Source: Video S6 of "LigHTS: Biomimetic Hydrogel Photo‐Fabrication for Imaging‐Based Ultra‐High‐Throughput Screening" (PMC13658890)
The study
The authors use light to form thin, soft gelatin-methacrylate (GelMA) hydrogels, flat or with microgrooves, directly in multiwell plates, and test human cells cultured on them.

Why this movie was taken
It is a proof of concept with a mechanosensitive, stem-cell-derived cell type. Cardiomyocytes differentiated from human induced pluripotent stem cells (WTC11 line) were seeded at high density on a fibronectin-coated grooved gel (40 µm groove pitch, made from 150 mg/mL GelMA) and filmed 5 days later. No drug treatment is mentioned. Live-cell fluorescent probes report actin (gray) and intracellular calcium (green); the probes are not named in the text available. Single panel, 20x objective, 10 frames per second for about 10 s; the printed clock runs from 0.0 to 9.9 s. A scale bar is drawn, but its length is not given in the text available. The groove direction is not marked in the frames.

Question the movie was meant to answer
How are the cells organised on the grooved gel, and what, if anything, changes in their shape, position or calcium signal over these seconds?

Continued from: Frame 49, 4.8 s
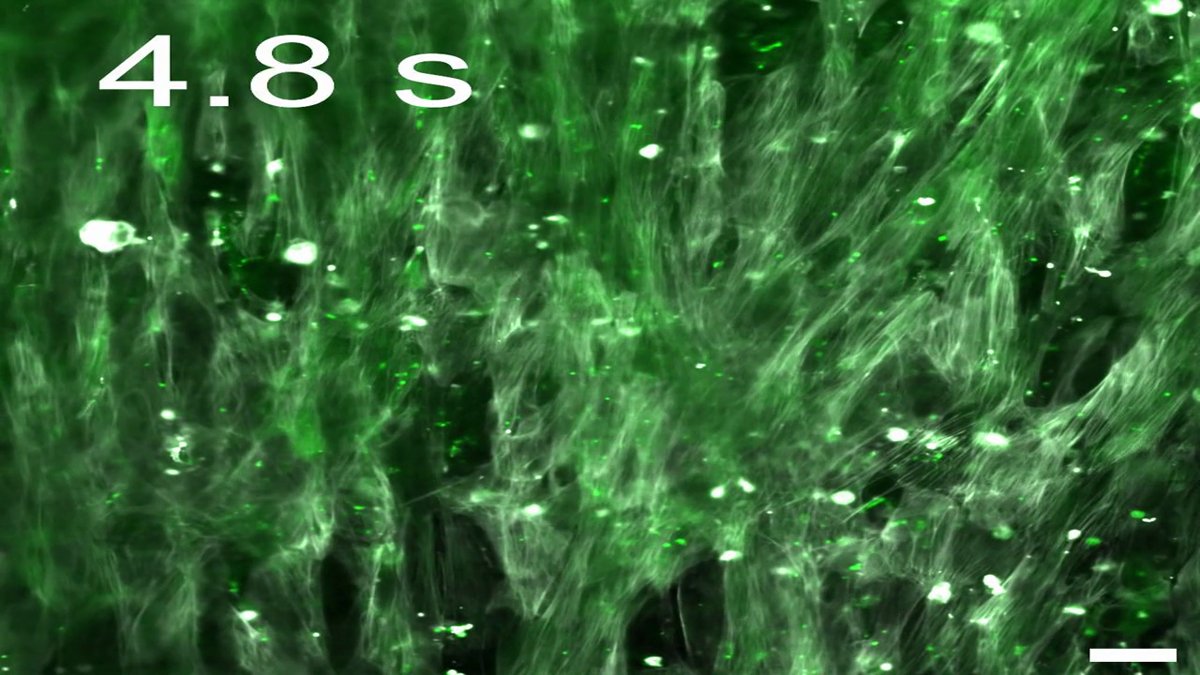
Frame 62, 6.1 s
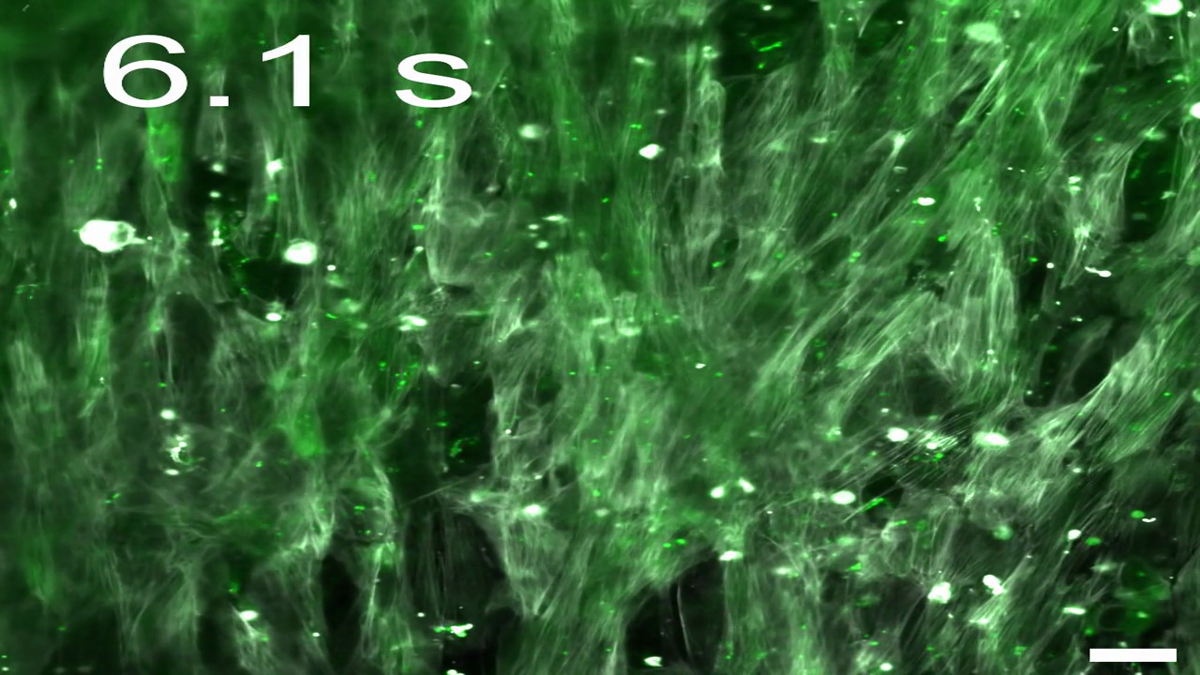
The cardiomyocytes are resting between beats and slowly clearing the last of their transient. The calcium signal declines gently from 4.8 to 6.1 s, a little more in the fan-shaped centre than in the aligned cells, with no renewed shared rise. SERCA and the sodium-calcium exchanger probably bring calcium toward its diastolic level. The signal has not yet fallen below its level just before the 3.3 s upstroke, so little bleaching needs to be invoked. This repeats the gradual dimming before that upstroke, further supporting that reading of the opening seconds.

No upstroke was seen before 3.3 s and none has followed by 6.1 s. If the rhythm is regular, beats are therefore more than about 3.3 s apart, a slow spontaneous rate. Pacemaker currents may be drifting the membrane toward threshold, but the calcium probe can't show voltage.

The small wedge-shaped cell finishes clearing its calcium by about 5.7 s and doesn't fire again, so its whole event took roughly 3.5 s. Actin bundles and bright bodies stay at rest, with no movement between beats.

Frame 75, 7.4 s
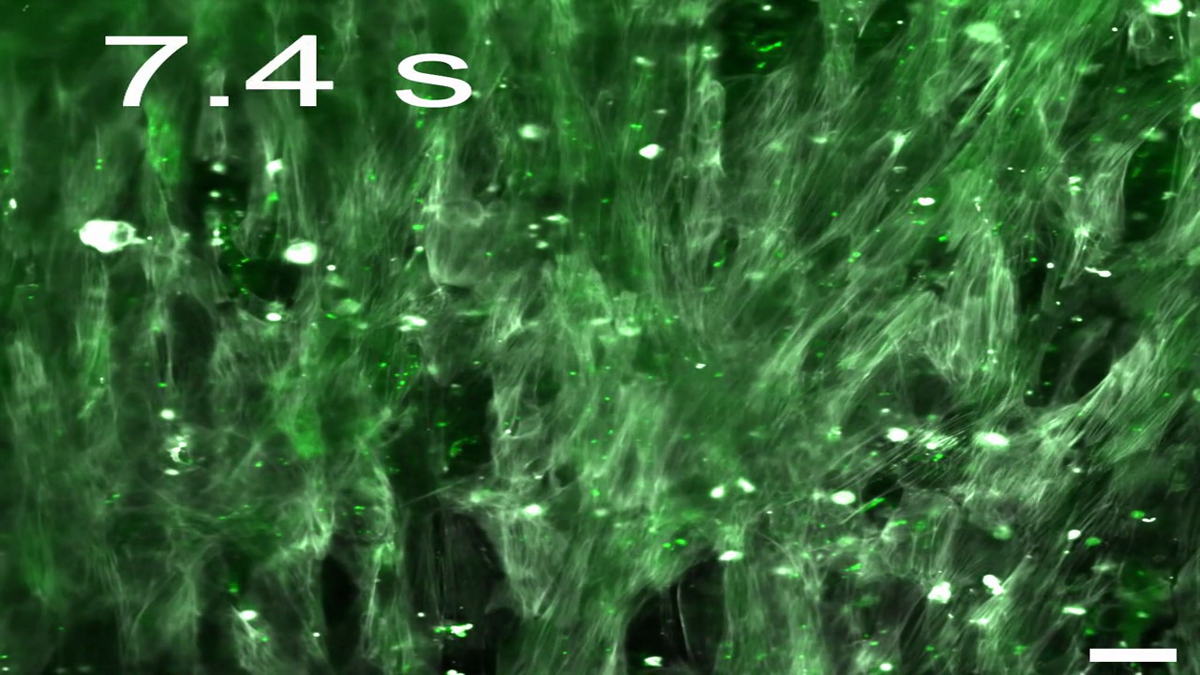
The cardiomyocytes stay quiescent between beats, and no cell fires visibly from 6.1 to 7.4 s. The calcium signal only drifts down a little, and the small wedge-shaped cell stays dim. No shared upstroke has followed the one at 3.3 s, so if the rhythm is regular the interval now exceeds 4.1 s. The beat before filming would then have begun at least 0.8 s before the clock started, consistent with the opening dimming being a late tail.

The sheet's calcium signal has returned to within about 1% of its level just before the 3.3 s upstroke. Bleaching has therefore cost little over these seconds and can't account for the several-percent dimming at the start, which makes calcium removal after an earlier beat much the likelier cause. Slow export by the sodium-calcium exchanger could explain what drift remains.

The actin bundles, gaps, bright bodies and the folded cell's lower edge hold position, so the sheet is mechanically relaxed and keeps its alignment at rest.

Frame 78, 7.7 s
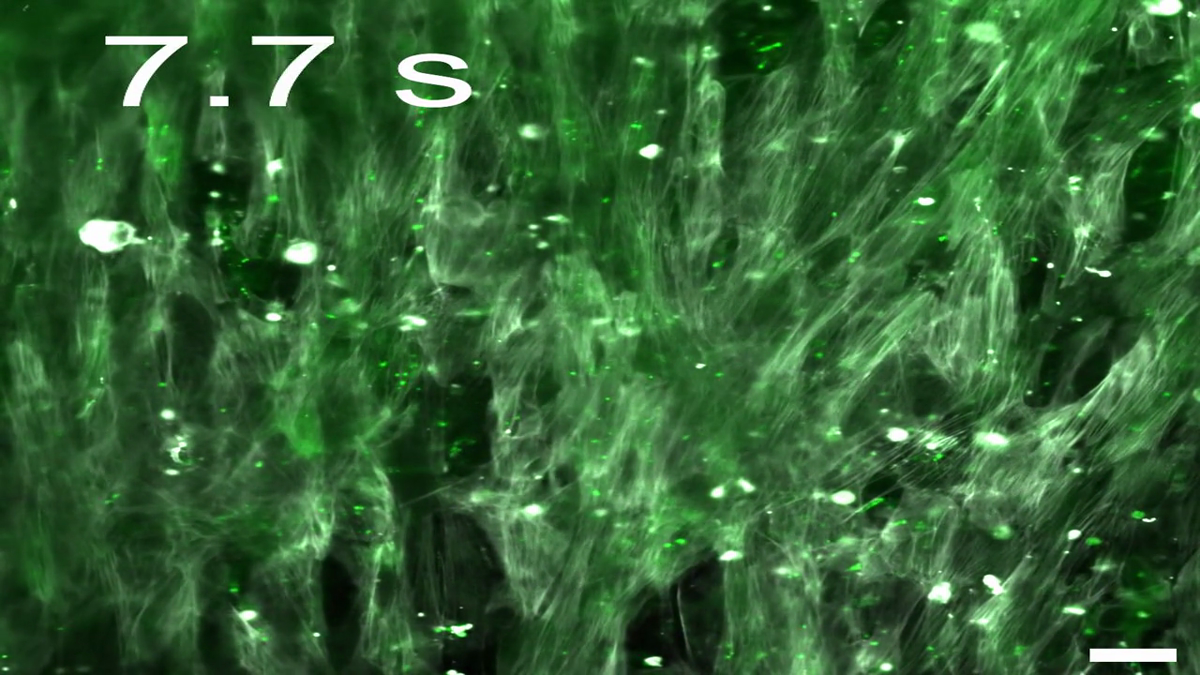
The cardiomyocytes are still at rest between beats. No cell shows a calcium upstroke from 7.4 to 7.7 s, and the small wedge-shaped cell stays dim. The aligned cells and the spaces among them keep their brightness and sharpness to within small frame-to-frame fluctuations, so no new step in calcium removal is detectable.

The last shared upstroke was at 3.3 s, so a regular rhythm would now need an interval longer than 4.4 s. Slow or irregular pacing is plausible in an immature, unstimulated sheet, where firing depends on how quickly pacemaker currents and spontaneous store release bring some cells to threshold. Neither process can be seen here.

Actin bundles, gap margins and compact bright bodies hold position, so the resting sheet keeps its alignment and shows no shortening.

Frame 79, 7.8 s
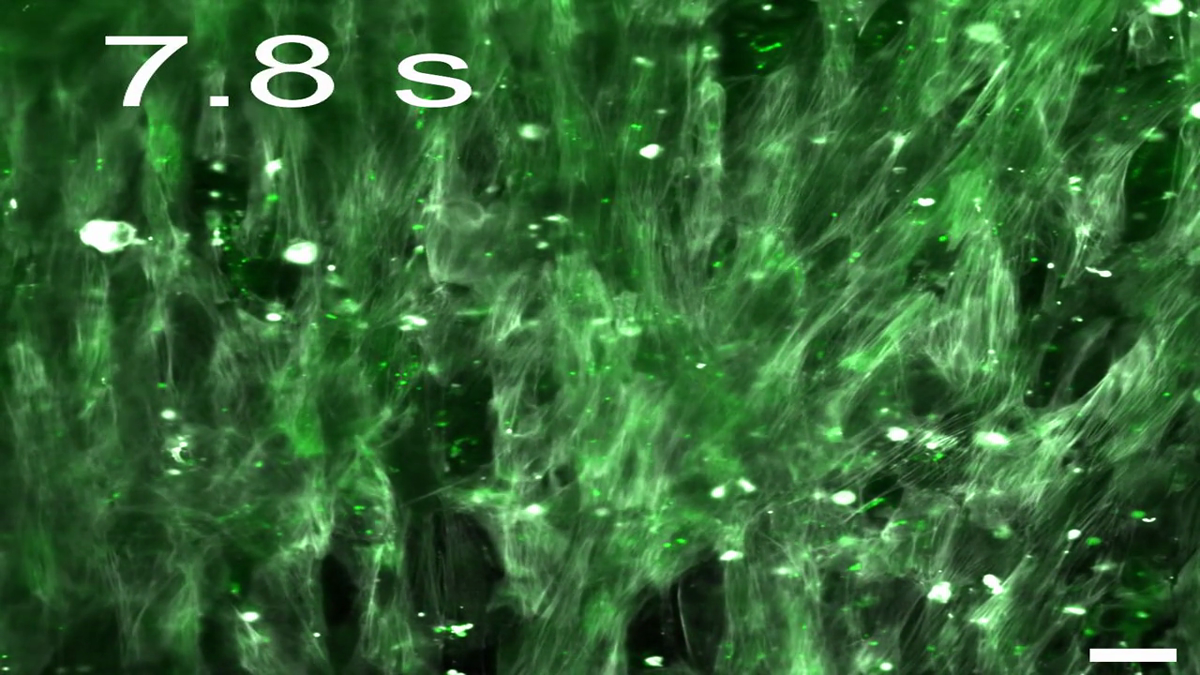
The cardiomyocytes fire together again and start to contract. Within one 0.1 s frame, calcium rises across the oblique region, the fan-shaped centre and parts of the aligned sheet, while the gaps stay dark and the compact bodies barely change brightness. The elongated oblique cell again lights up along its length, so the same cell responds early in both beats. That repeatability suggests stable differences in calcium release or dye loading, with action potentials probably triggering L-type entry and ryanodine-receptor release as before.

This upstroke comes about 4.5 s after the one at 3.3 s, or roughly 13 beats per minute if the rhythm is regular. The preceding beat would then have begun about 1.2 s before filming. The opening calcium levels do match those reached 1.1 to 1.2 s after the 3.3 s upstroke, which strongly supports the opening dimming as a transient's tail.

The rise is again patchy, and no travelling front or origin can be resolved. Actin bundles and bright bodies begin to shift in the same frame, in the same regions and directions as in the first beat, so excitation is again coupled to shortening.

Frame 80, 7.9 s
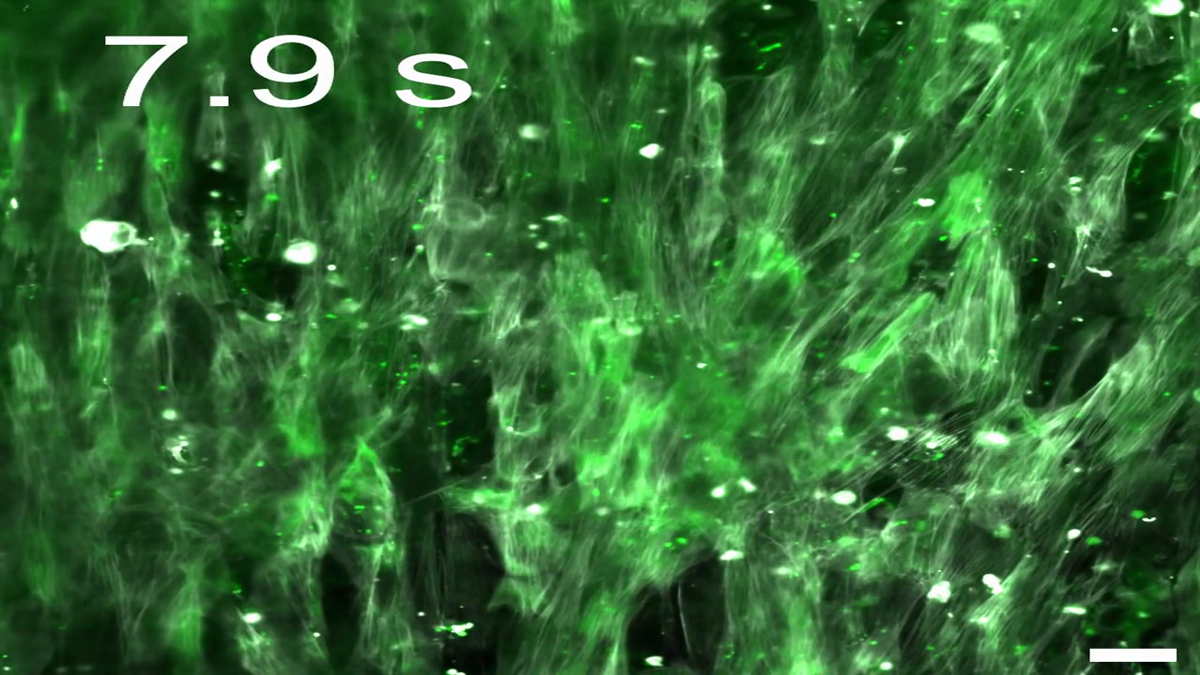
The cardiomyocytes are still filling with calcium and contracting in the rising phase of this second beat, and the same cells lead as at 3.4 s. The elongated oblique cell brightens along its whole length, the fan-shaped centre and the upper-right patch gain strongly, and the actin-outlined cell left of the lower gap lights up too. Many aligned cells on the far left rise much less, as they did early in the first beat. A pattern this repeatable points to stable differences between cells in store release, coupling or dye loading, rather than chance variation from beat to beat.

The rise again spans at least two frames without a visible travelling front, so slow inward calcium spread or slow probe kinetics remain possible.

Actin bundles and bright bodies have already made about four-fifths of their movement. Tissue around the folded cell beside the dark hole, the patch above the oblique region and the actin-rich cells left of the lower gap is drawn the same way as before. The same cells therefore act again as contraction centres, with weaker neighbours pulled along.

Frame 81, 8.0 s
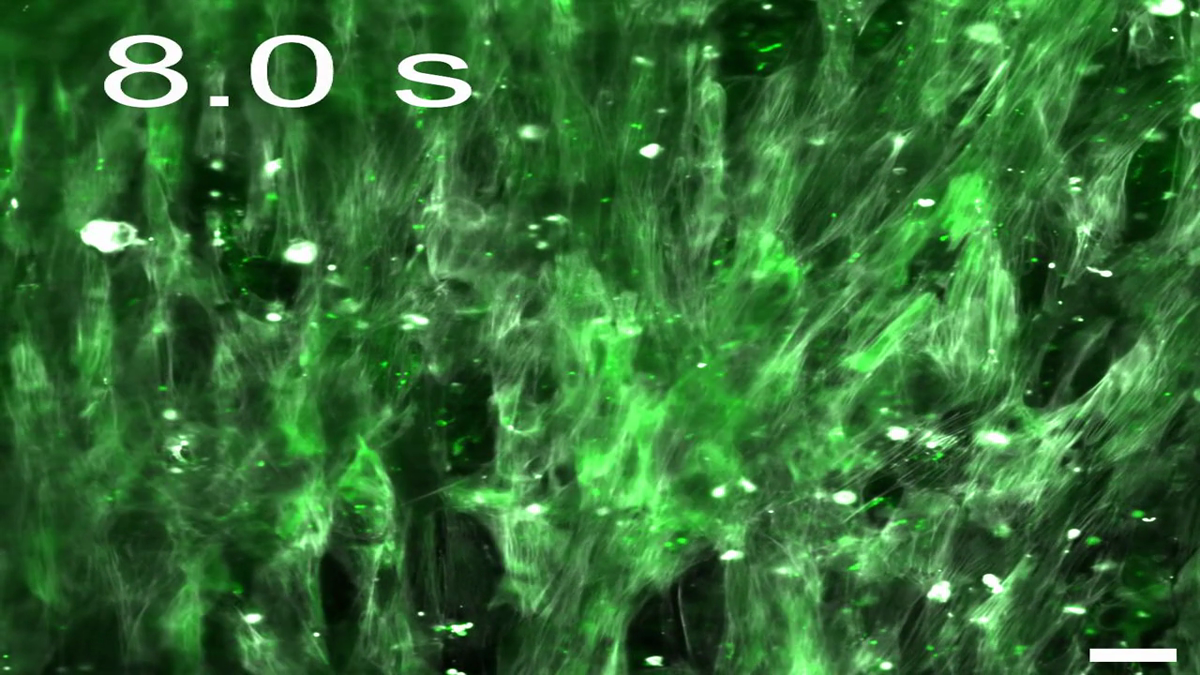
The sheet reaches peak contraction while the earliest cardiomyocytes near their calcium peak and slower cells keep filling. The elongated oblique cell gains little over this 0.1 s, so release and removal are probably approaching balance there, although a probe near saturation would also level off. The fan-shaped centre still rises clearly, as does the actin-outlined cell by the lower gap. A slender cell at the far left and an aligned cell below the dark hole brighten along their length. This lag of the centre and the aligned cells repeats the first beat, again favouring stable differences in calcium handling.

Actin bundles and bright bodies are now as far displaced as at 3.5 s, up to about one-sixteenth of the scale bar, and their map of movement is nearly identical to the first beat's. In the most strongly shortening patches, tissue area shrinks by about 5%. Because neighbouring patches move toward one another while others are stretched, a focus change or drift can't explain it. The dark hole itself hardly changes outline, so the pull is uneven across the sheet.

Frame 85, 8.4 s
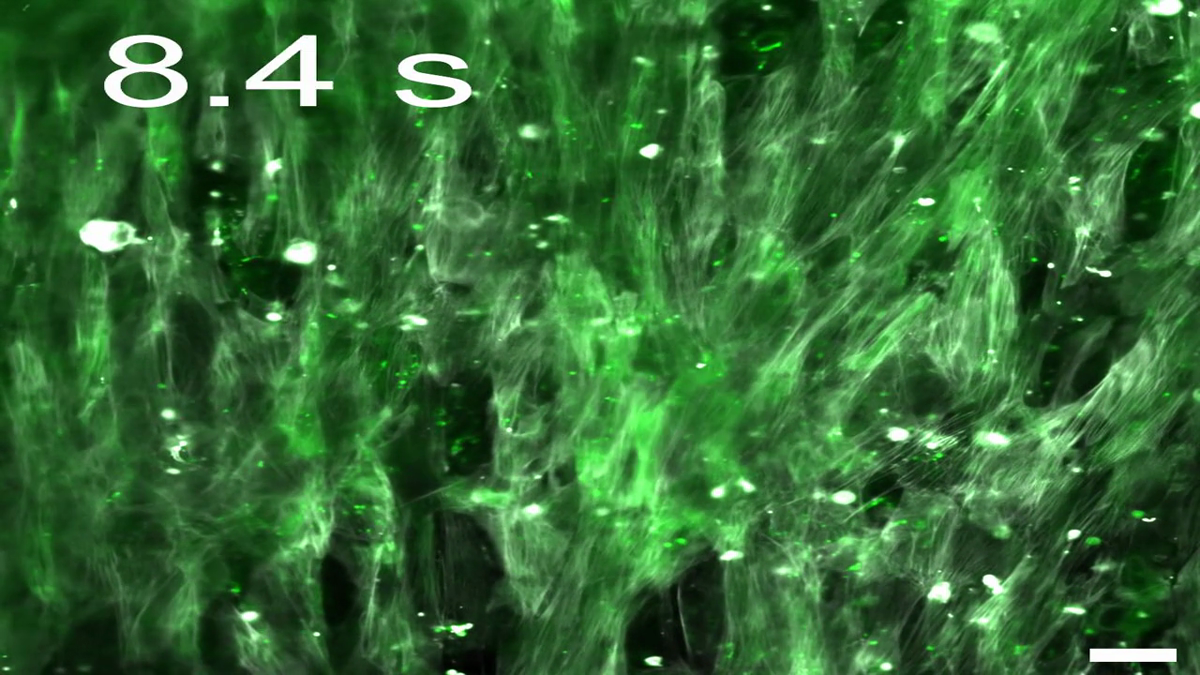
The cardiomyocytes relax past the peak of their second beat, and calcium removal overtakes release in the same order as before. The elongated oblique cell and its upper-right neighbours stay high to about 8.2 s, then fade clearly by 8.4 s. The aligned cell below the dark hole dims mainly at the end. The fan-shaped centre still keeps about three-quarters of its rise. At a similar delay in the first beat, the oblique cell had also faded and the centre lagged. Such repeatability favours lasting differences in action-potential length or SERCA uptake, though probe saturation could also hold the centre bright.

The small wedge-shaped cell was dim when this beat began and doesn't light up with it, the clearest evidence yet that it isn't driven by the sheet's excitation.

Actin bundles and bright bodies have returned about two-thirds of the way to rest, including the folded cell, whose lower edge had been drawn toward its body. As in the first beat, relaxation runs ahead of the calcium signal. The centre's actin returns on about the same schedule as elsewhere, which gives less support to a longer action potential there, unless its neighbours carry it passively.

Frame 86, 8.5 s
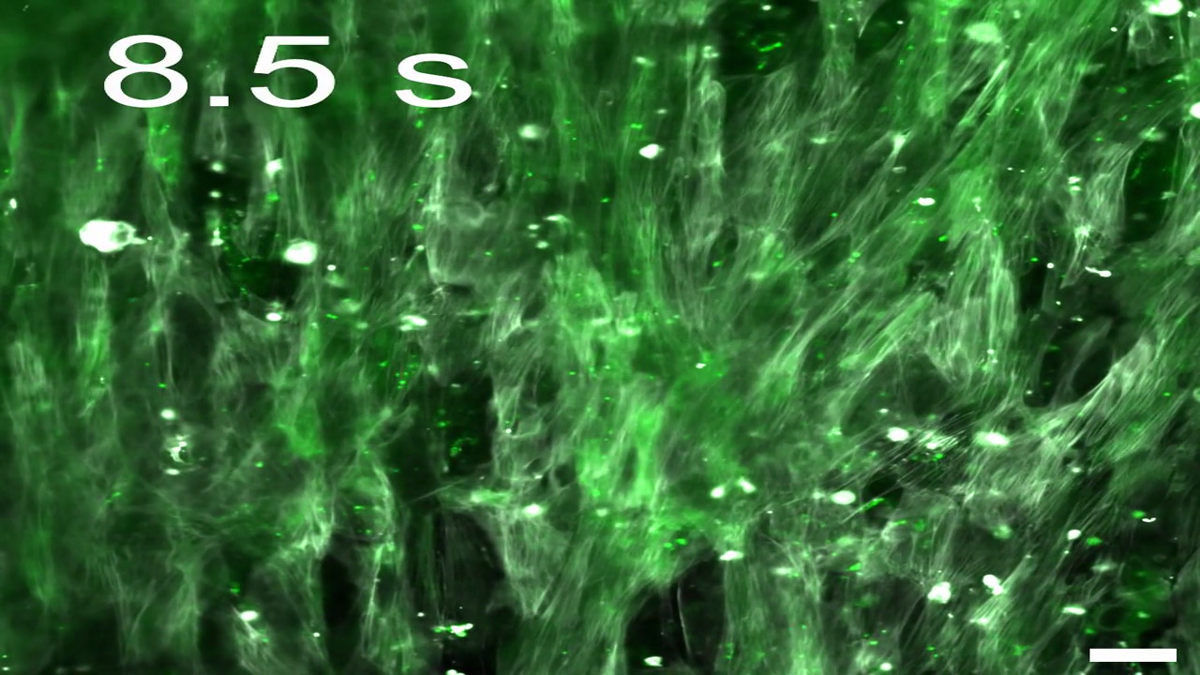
The fan-shaped centre follows in recovery: its cardiomyocytes, which still held most of their calcium signal at 8.4 s, fall to about half of their rise by 8.5 s, while the oblique cell and its upper-right neighbours keep declining. The centre reaches half about 0.7 s after the 7.8 s upstroke, matching the first beat, when it did so near 4.0 s after the 3.3 s upstroke. The delay is therefore a reproducible property of this region, perhaps a longer action potential or slower SERCA-driven uptake, although a probe near saturation would delay the apparent fall just as repeatably.

The aligned cells to the left dim more gently, so removal remains uneven across the sheet. The small wedge-shaped cell stays a faint streak, again apart from the beat.

Actin bundles and bright bodies continue back toward rest, with only about one-sixth of their peak displacement left, and the folded cell's lower edge returns with them. The centre is thus nearly relaxed while half of its calcium signal remains.

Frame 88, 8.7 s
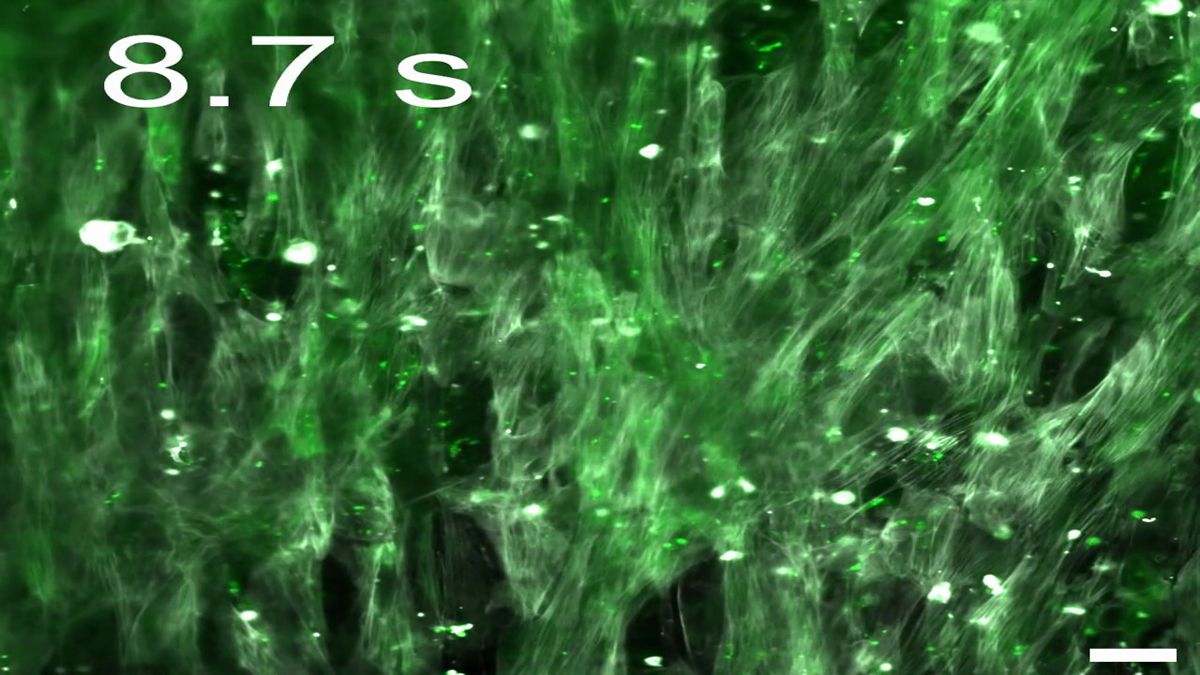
Calcium removal now dominates across the whole sheet, and the fan-shaped centre is shedding calcium fastest. Its cardiomyocytes fade steadily from 8.5 through 8.6 to 8.7 s and lose much of their excess over their neighbours. The oblique cell and its upper-right neighbours, which began recovering sooner, now change more gently, as expected when removal slows as calcium falls. Once the centre's recovery begins, it is about as brisk as the oblique cell's was. That makes a late start to decay, from a longer action potential or a saturated probe, a somewhat better explanation for the lag than slow uptake by SERCA.

By 0.9 s after the upstroke, the sheet has repeated the first beat's course, with the centre's steep fall coming late. The small wedge-shaped cell remains a faint streak, so it has stayed silent through this beat.

Actin bundles, bright bodies and the folded cell's lower edge have essentially returned to their resting positions. Mechanical relaxation is nearly complete while calcium is still clearing, which fits the saturated or slow probe at least as well as prolonged activation in the centre.

